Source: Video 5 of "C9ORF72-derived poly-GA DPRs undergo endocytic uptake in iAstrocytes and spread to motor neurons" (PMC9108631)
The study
The authors make recombinant, dye-labelled poly-GA, a dipeptide repeat protein linked to ALS/FTD, add it as oligomers or fibrils to the medium of cultured glia and neurons, and test how the cells handle it.

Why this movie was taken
It is part of the description of poly-GA in astrocytes. A healthy-donor human iAstrocyte (derived from induced neural progenitor cells) was exposed to 1 µM ATTO550-labelled poly-GA fibrils for 24 h, washed, and imaged live at 37°C. Only the poly-GA signal is shown; colour gives its intensity (blue lowest, red highest), not different molecules. Single panel, 3D-volume rendering of deconvolved Airyscan z-stacks, lateral resolution about 190 nm. 60 time points were taken, about one full stack per second; the file has more frames than this, so its playback timing is unsure. No clock is visible. Grid and axis numbers are printed, but the scale is unsure. Coloured arrowheads are the authors' annotations, with a printed key.

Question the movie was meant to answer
How, if at all, do the individual poly-GA spots move over time in a living astrocyte?

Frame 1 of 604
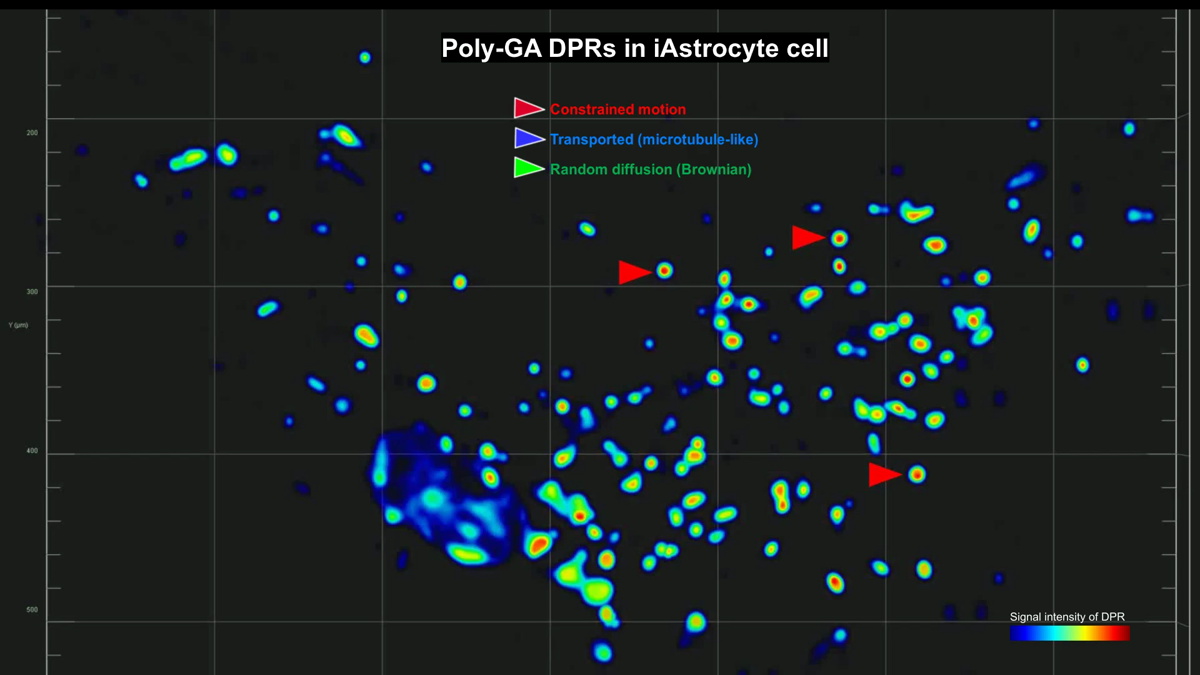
Astrocytes clear protein from their surroundings by endocytosis and phagocytosis, then pass it through endosomes to lysosomes. In other cells, dynein and kinesin haul these vesicles along microtubules in runs, while actin, organelle contacts and crowded cytoplasm hold many of them nearly in place between runs. This iAstrocyte has had 24 h to take up poly-GA fibrils and was then washed, so most of the remaining ATTO550 signal should be inside it or stuck to its surface. The cell outline, compartments and microtubules are unlabelled.

The cell now holds poly-GA as well over a hundred separate packets rather than an even cytoplasmic haze, which fits vesicle-enclosed cargo, though bare aggregates would look similar. Packets differ widely in peak intensity, so they probably carry different poly-GA loads. Many are small and round, while elongated or paired ones may be neighbours too close to resolve. The largest deposits crowd beside a big, faint oval body with brighter patches inside or over it. This body is only about six or seven typical packets across, whereas in the same study's vimentin-stained iAstrocyte the nucleus is dark for poly-GA and some thirty packets or more across. It is therefore probably a large aggregate or compartment rather than the nucleus, although display thresholds differ and no nuclear label is shown.

The authors mark three compact, bright packets as constrained, but a single time point shows no motion. Stack-by-stack tracking will test whether packets are held, carried or diffusing.

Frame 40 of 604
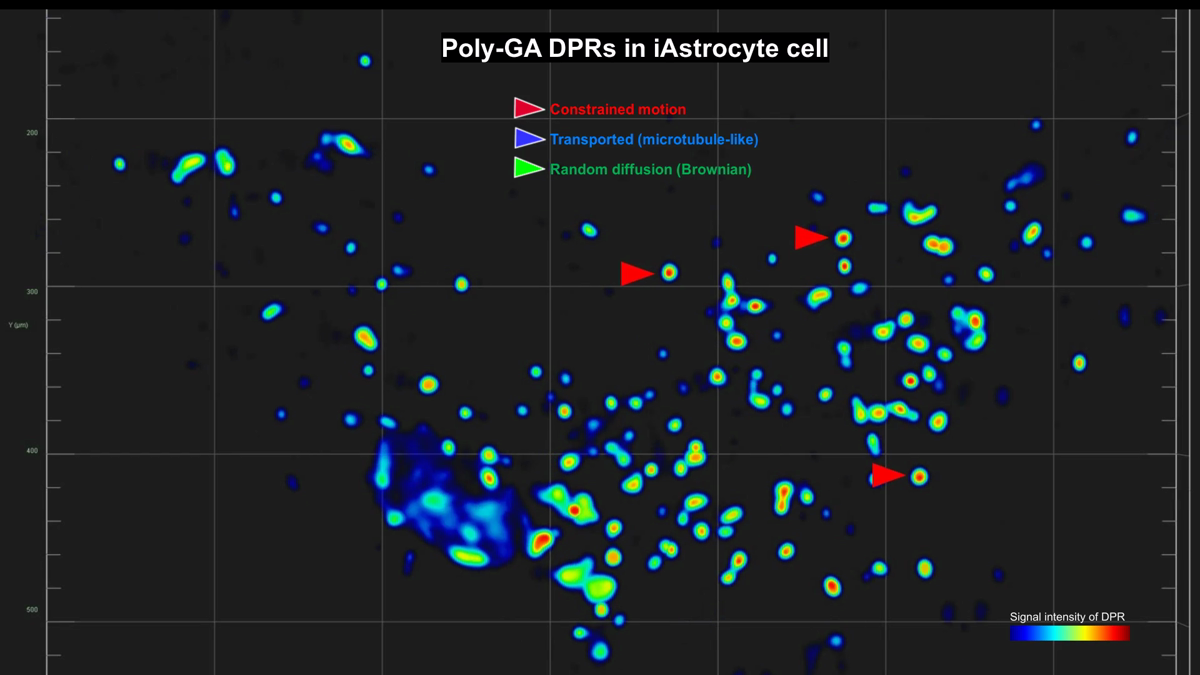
Most poly-GA packets stay put while a few travel, so this astrocyte probably holds much of its cargo in place and carries some of it. The three packets marked as constrained shift only slightly, and their neighbours shift with them, which looks more like whole-cell movement or stage drift than independent motion. The two main bodies of the lower large deposit and the faint oval body also keep their arrangement, perhaps through tethering, crowding or loss of motor engagement. At the deposit's tip, however, a small bead parts from the bead it had been touching and settles a bead-width or two away, so cargo pressed against a held deposit need not be bound to it.

Below the main group, one packet lingers, stretches, then advances several of its own widths past stationary neighbours, ending as a bright bead with a smaller bead trailing. This slow-then-fast run in one direction fits motor haulage along a microtubule, although one short run cannot exclude a chance excursion. The stretching could be a deformed vesicle, two packets travelling together, or movement during stack acquisition.

A second packet moves fairly steadily toward the lower marked one, ending partly hidden by its arrowhead; whether they touch is unclear.

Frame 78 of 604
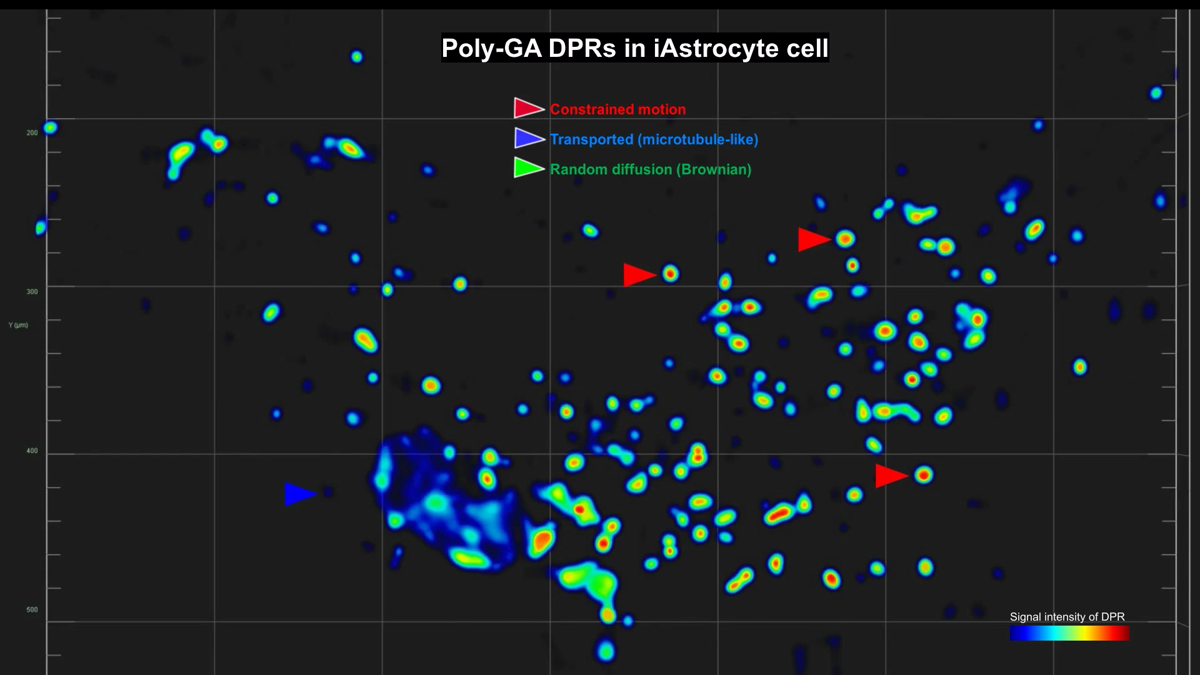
The astrocyte is carrying some poly-GA packets in uneven, directed runs while holding most of the rest in place. The packet now marked as transported is very faint, so it probably carries little poly-GA. It makes one long step past neighbours that stay put, slows, then moves on roughly the same way, closing on the large oval body and ending just outside it. Persistent direction with pauses fits a vesicle hauled by motors along a microtubule. With neither the nucleus nor microtubule polarity labelled, dynein cannot be told from kinesin.

A brighter packet on the opposite side from the main group moves away from the centre instead: it lingers, runs outward, then stops. Cargo is therefore moving both ways, and a heavier load does not by itself prevent travel. The bead that had parted from the tip of the lower large deposit comes back to it, a reversal that fits a loose tether, confinement or diffusion rather than one sustained run.

The three constrained packets barely shift. Elsewhere, some elongated packets tilt or separate into two beads with little net travel, which suggests loosely held neighbours or deformable compartments rather than rigidly fixed aggregates.

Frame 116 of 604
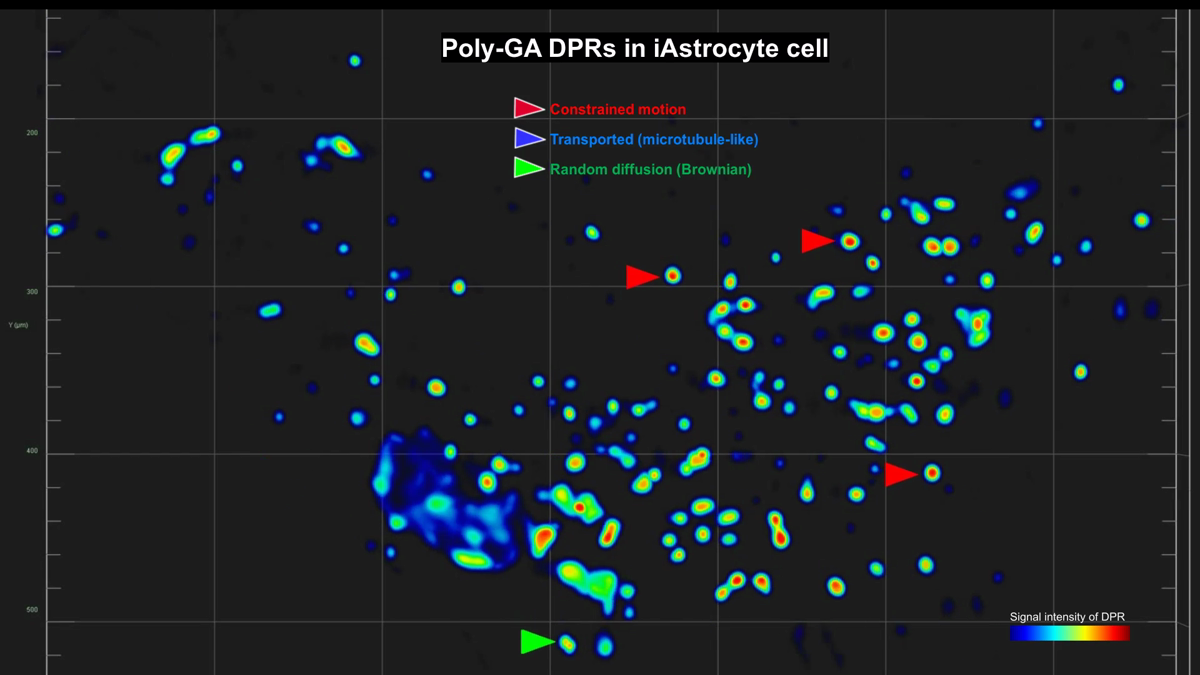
The astrocyte holds many poly-GA packets in place but still lets some turn or slip free. Among stationary neighbours, one bright two-lobed packet rotates by roughly a right angle, in the same sense throughout, while its centre barely moves. The lobes stay joined, which supports two linked vesicles, a deformed compartment or one elongated aggregate more than neighbours passing by chance. A motor pulling one end of a tethered body could turn it, but thermal rotation remains possible.

A bead at the tip of the lower large deposit leaves early. It can be followed a few widths out to the packet then marked as randomly diffusing, so that packet probably began in contact with the deposit; the tip had earlier shed and regained a similar bead, perhaps the same one. Its brief path so far cannot separate diffusion from a short pull. From the other side, a smaller bead steps toward the same deposit and halts beside it, so material is approaching as well as leaving. Meanwhile the faint transported packet nearly stalls before its marker goes, and the constrained packets shift only slightly.

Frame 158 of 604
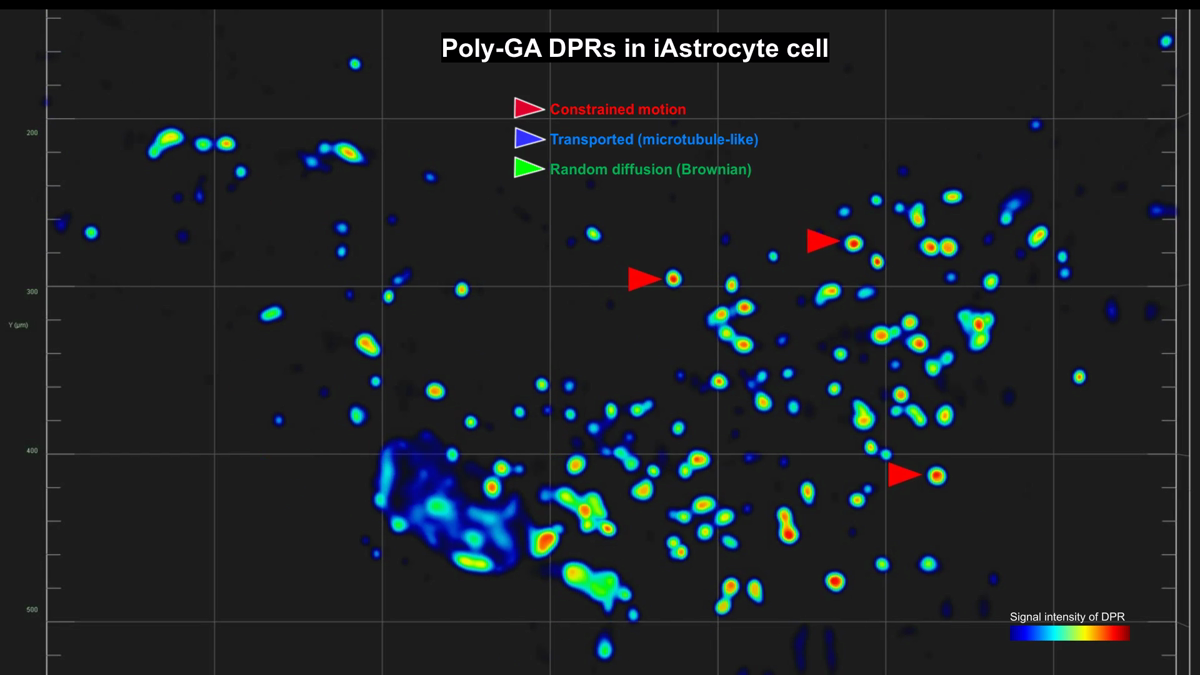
The astrocyte still holds most poly-GA in place, while the packet marked as randomly diffusing wanders more freely. It moves slightly away from its fainter neighbour, reverses until the two touch, then retreats and leaves through the field edge, covering up to about two packet widths between stacks. These reversals fit diffusion in a loosely held vesicle or aggregate better than one sustained motor run, but opposing motors taking turns could look alike, and the track is short.

On the far side of the main group, a moderately bright, unmarked packet that had mostly rested sets off toward the large irregular cluster late in this interval. It passes close beside a stationary bead and keeps its direction in every update, as a motor engaging after a pause would produce.

Beside the upper large deposit, an elongated bright packet swings round, lines up end to end with it, then stays against it as a shorter, dimmer bead. This could be docking before vesicle fusion, but no mixing is visible, and tilting in depth could also shorten it.

A peripheral packet moves inward in uneven steps and then rests, while another at the opposite edge apparently jumps outward in one step and stops. Both fit intermittent motor transport, so directed movement is not limited to marked packets. The constrained three barely shift.

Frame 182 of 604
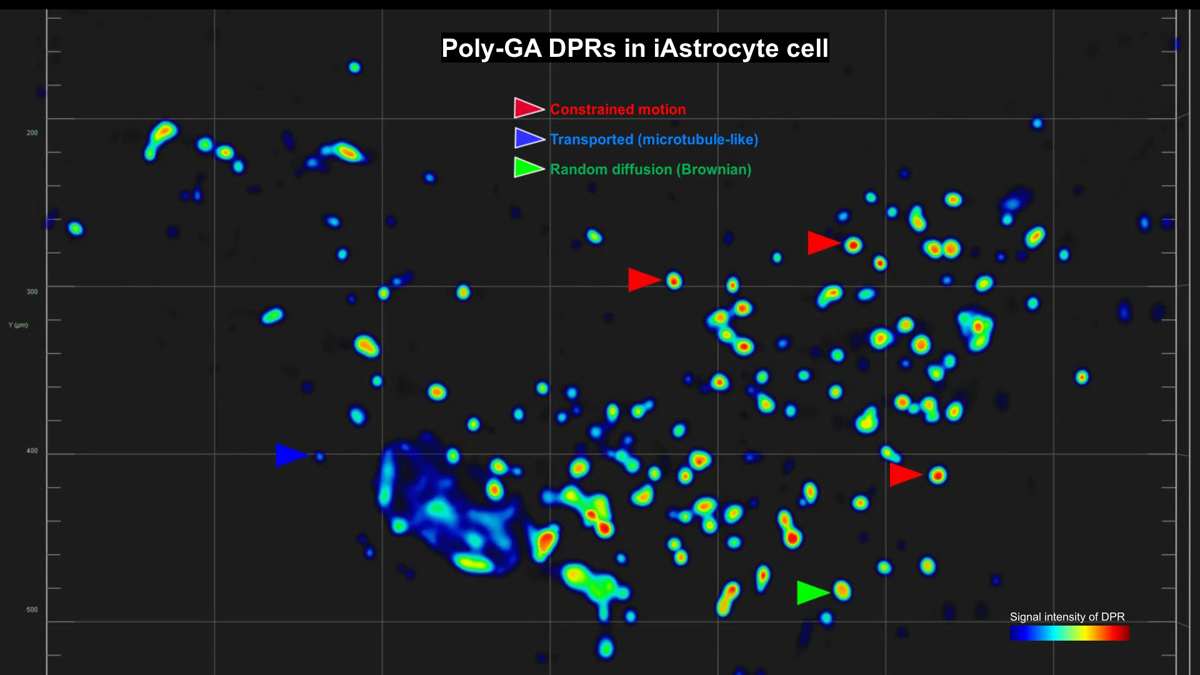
The astrocyte is still carrying poly-GA singly: one faint, newly marked transported packet advances toward the large oval body in repeated steps without reversing, while neighbours largely stay put. This packet had sat almost still since the first stack, about half a minute, so transport here includes a switch from a long rest to a run, as when motors engage or a tether lets go. Its one brief halt coincides with nearly every packet halting, so it is probably a repeated stack rather than a motor pause. The unmarked packet on the far side of the main group keeps to its course toward the large irregular cluster, also without reversing and at a slow, fairly even pace.

The packet marked as randomly diffusing moves by less than its own width, mostly early, then only jitters. That could be slow diffusion or a loosely caged vesicle. Its shape and peak intensity also change, perhaps through tilting or depth.

The bead against the upper large deposit brightens and lengthens again. This weakens the docking idea in my previous note and suggests its dimming came from tilting or overlap, not loss of poly-GA.

A small packet beside an elongated one drifts about its own width away, showing that close neighbours need not be joined. The three constrained packets barely shift.

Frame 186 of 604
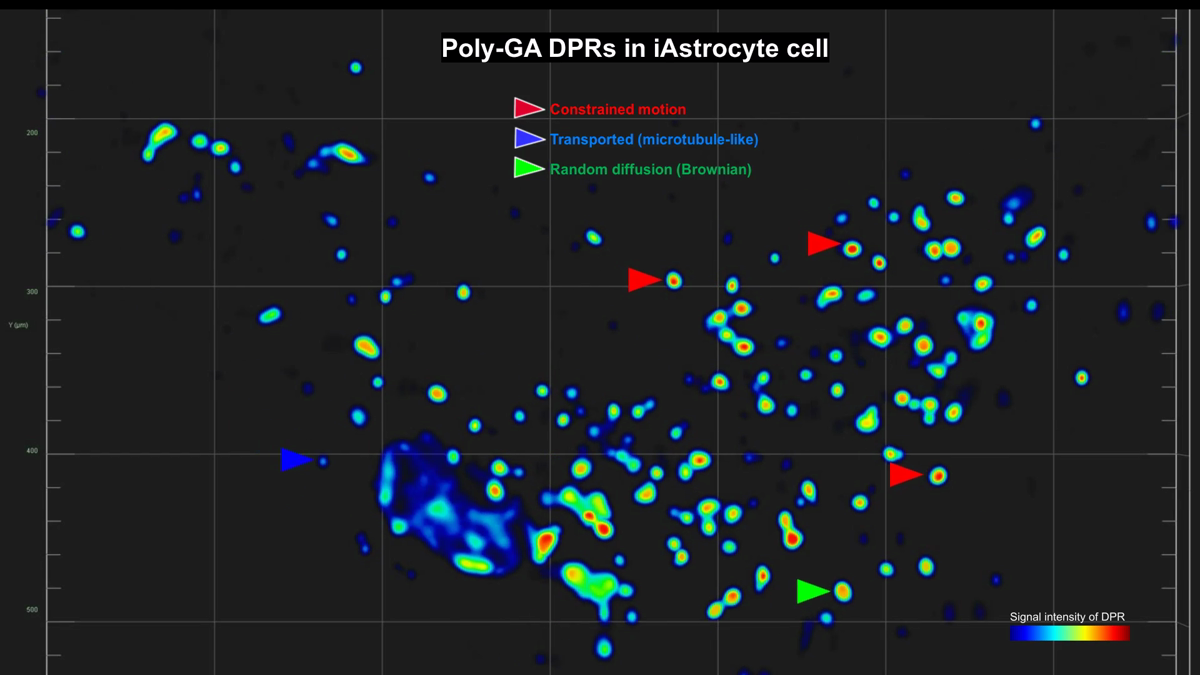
The astrocyte lets a bright two-lobed poly-GA packet between the lower large deposit and the randomly diffusing packet come partly apart while most of its neighbours hold still. Its lobes swing to a shallower angle and separate into two distinct beads, mostly in one early step, then stay close together. This fits two vesicles touching or tethered better than one rigid aggregate, although a compartment stretching or tilting in depth could look alike. No sustained run follows, so there is no clear sign of motor haulage.

The faint transported packet keeps creeping toward the large oval body without reversing, which supports slow directed carriage. Far from the main group, two adjacent beads shift together toward a larger elongated packet, suggesting a shared tether or local movement of the cytoplasm. The randomly diffusing packet and the constrained three barely move, so over so short an interval the two classes look the same.

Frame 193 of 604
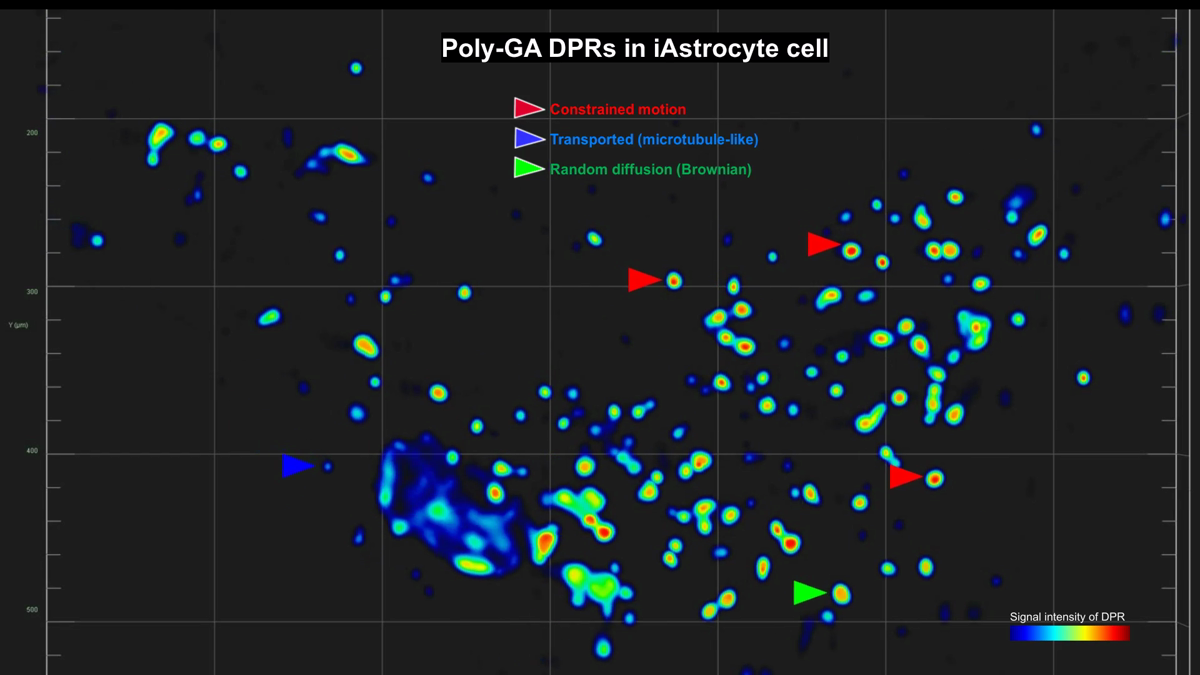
The astrocyte moves a few poly-GA packets in short steps while reshaping small clusters, holding most other cargo in place. A peripheral packet on the oval body's side of the cell barely moves, then jumps inward past still neighbours, as a brief motor pull would do. Across the cell, a packet takes two steps in one direction toward the large outer cluster. A faint bead farther out hops outward and comes back, so it is not making a sustained run; alternating motors or loose tethering could explain this.

Above the lower constrained packet, one bead parts from a three-bead group, and the remaining pair swings into an upright chain. Next to it, a broad packet extends a narrow arm late on. This could be a membrane tubule pulled by a motor, or a smaller vesicle emerging from behind it.

The faint transported packet still creeps toward the oval body. The randomly diffusing packet and the lower constrained one shift by similarly tiny amounts, so this interval does not distinguish them.

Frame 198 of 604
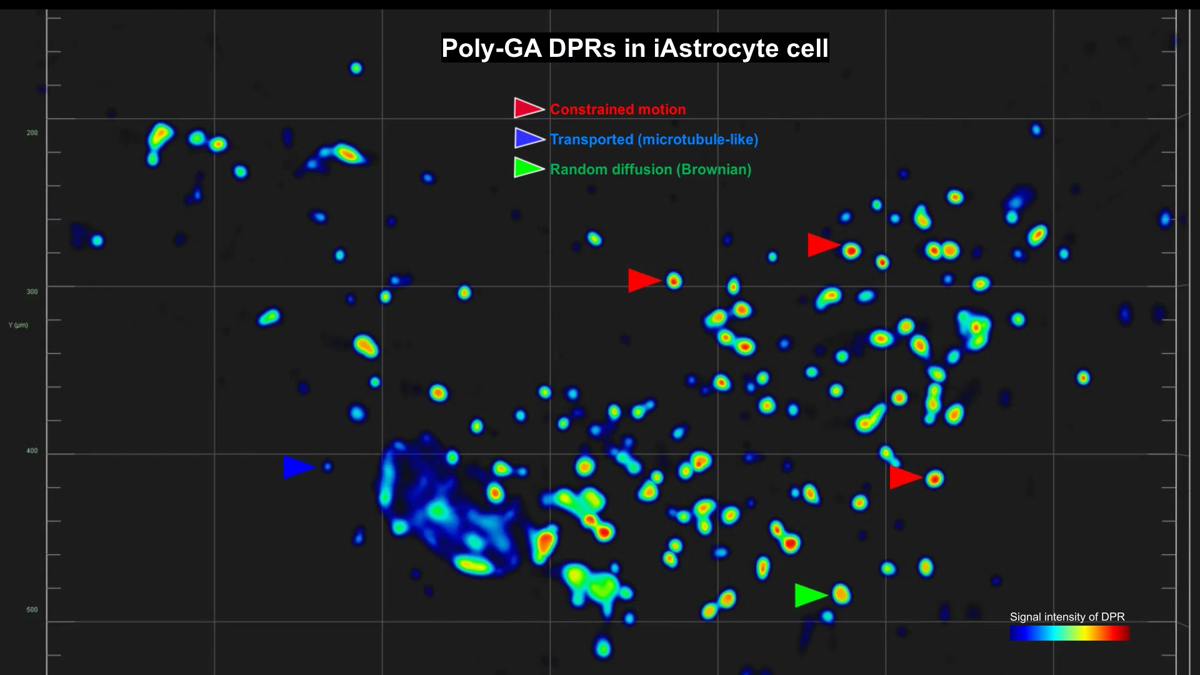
The astrocyte shows no resolvable movement of poly-GA over this interval. The transported, randomly diffusing and constrained packets all hold position, as do the deposits beside the oval body, and the broad packet keeps its narrow arm. Because even the moving classes stop together, this is one stack shown repeatedly rather than the cell pausing all its traffic: the whole field has been replaced about every five frames so far, and this interval falls inside one stack. At the stated rate, five frames are therefore about one second of cell time. The transported and diffusing arrowheads slide slightly while their packets do not, so arrowhead movement is not evidence of cargo movement.

The stillness therefore neither shows that motors have stalled nor strengthens the case for tethering, and the arm's persistence does not yet show that it is a stable tubule. It also qualifies my earlier notes: single-step jumps may be smooth runs of about a second, sampled only at their ends.

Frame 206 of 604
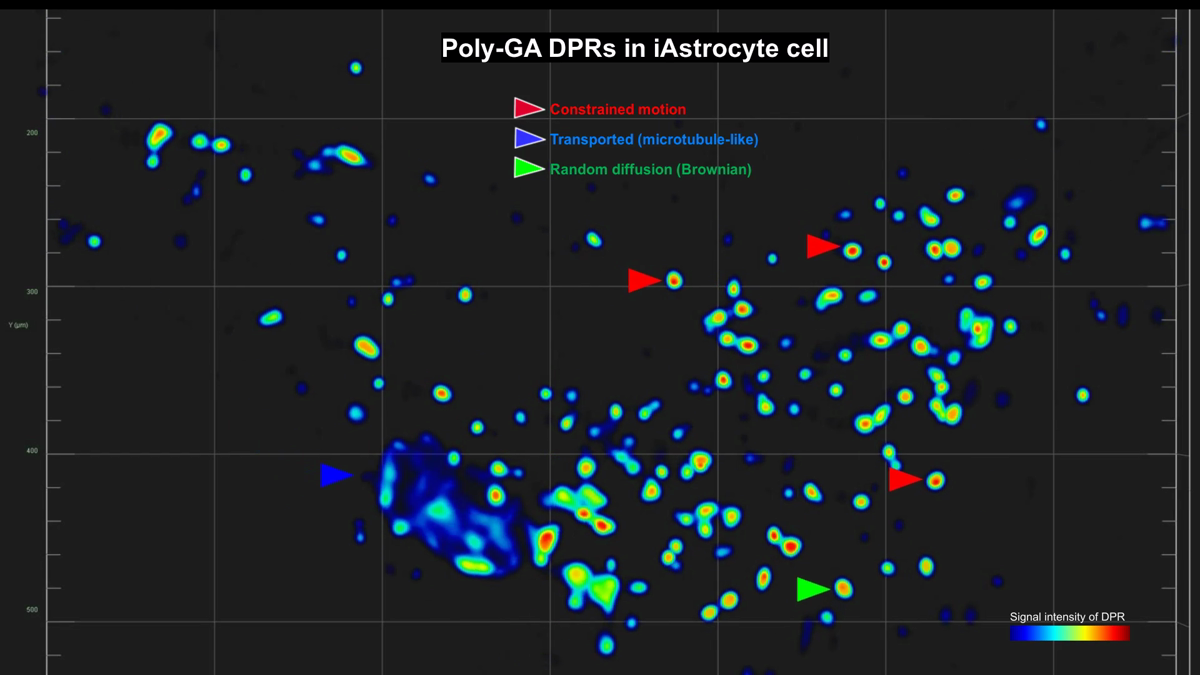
The astrocyte probably carries the faint transported packet to the edge of the large oval body in one inward jump. It hardly moves at first, then vanishes from its old place while a dimmer smudge appears several packet widths on, where the authors' arrowhead now points. Persistent direction favours motor haulage, but that identity rests on the marker, and dimming could mean a depth change rather than lost poly-GA.

A small bead leaves the flank of the lower large deposit in two outward steps, so it was probably resting against it or loosely tethered. The broad packet's arm now reads as a separate bead, favouring a neighbouring vesicle over a tubule. Nearby, the upright chain breaks and its lower part swings against a brighter packet. The unmarked packet approaching the large irregular cluster keeps its inward course and is now close to it.

The diffusing packet drifts slightly; the constrained three barely shift. Movement comes in two updates about five frames apart, each spanning roughly a second, so the jump to the oval body is a fast run rather than an instantaneous shift.

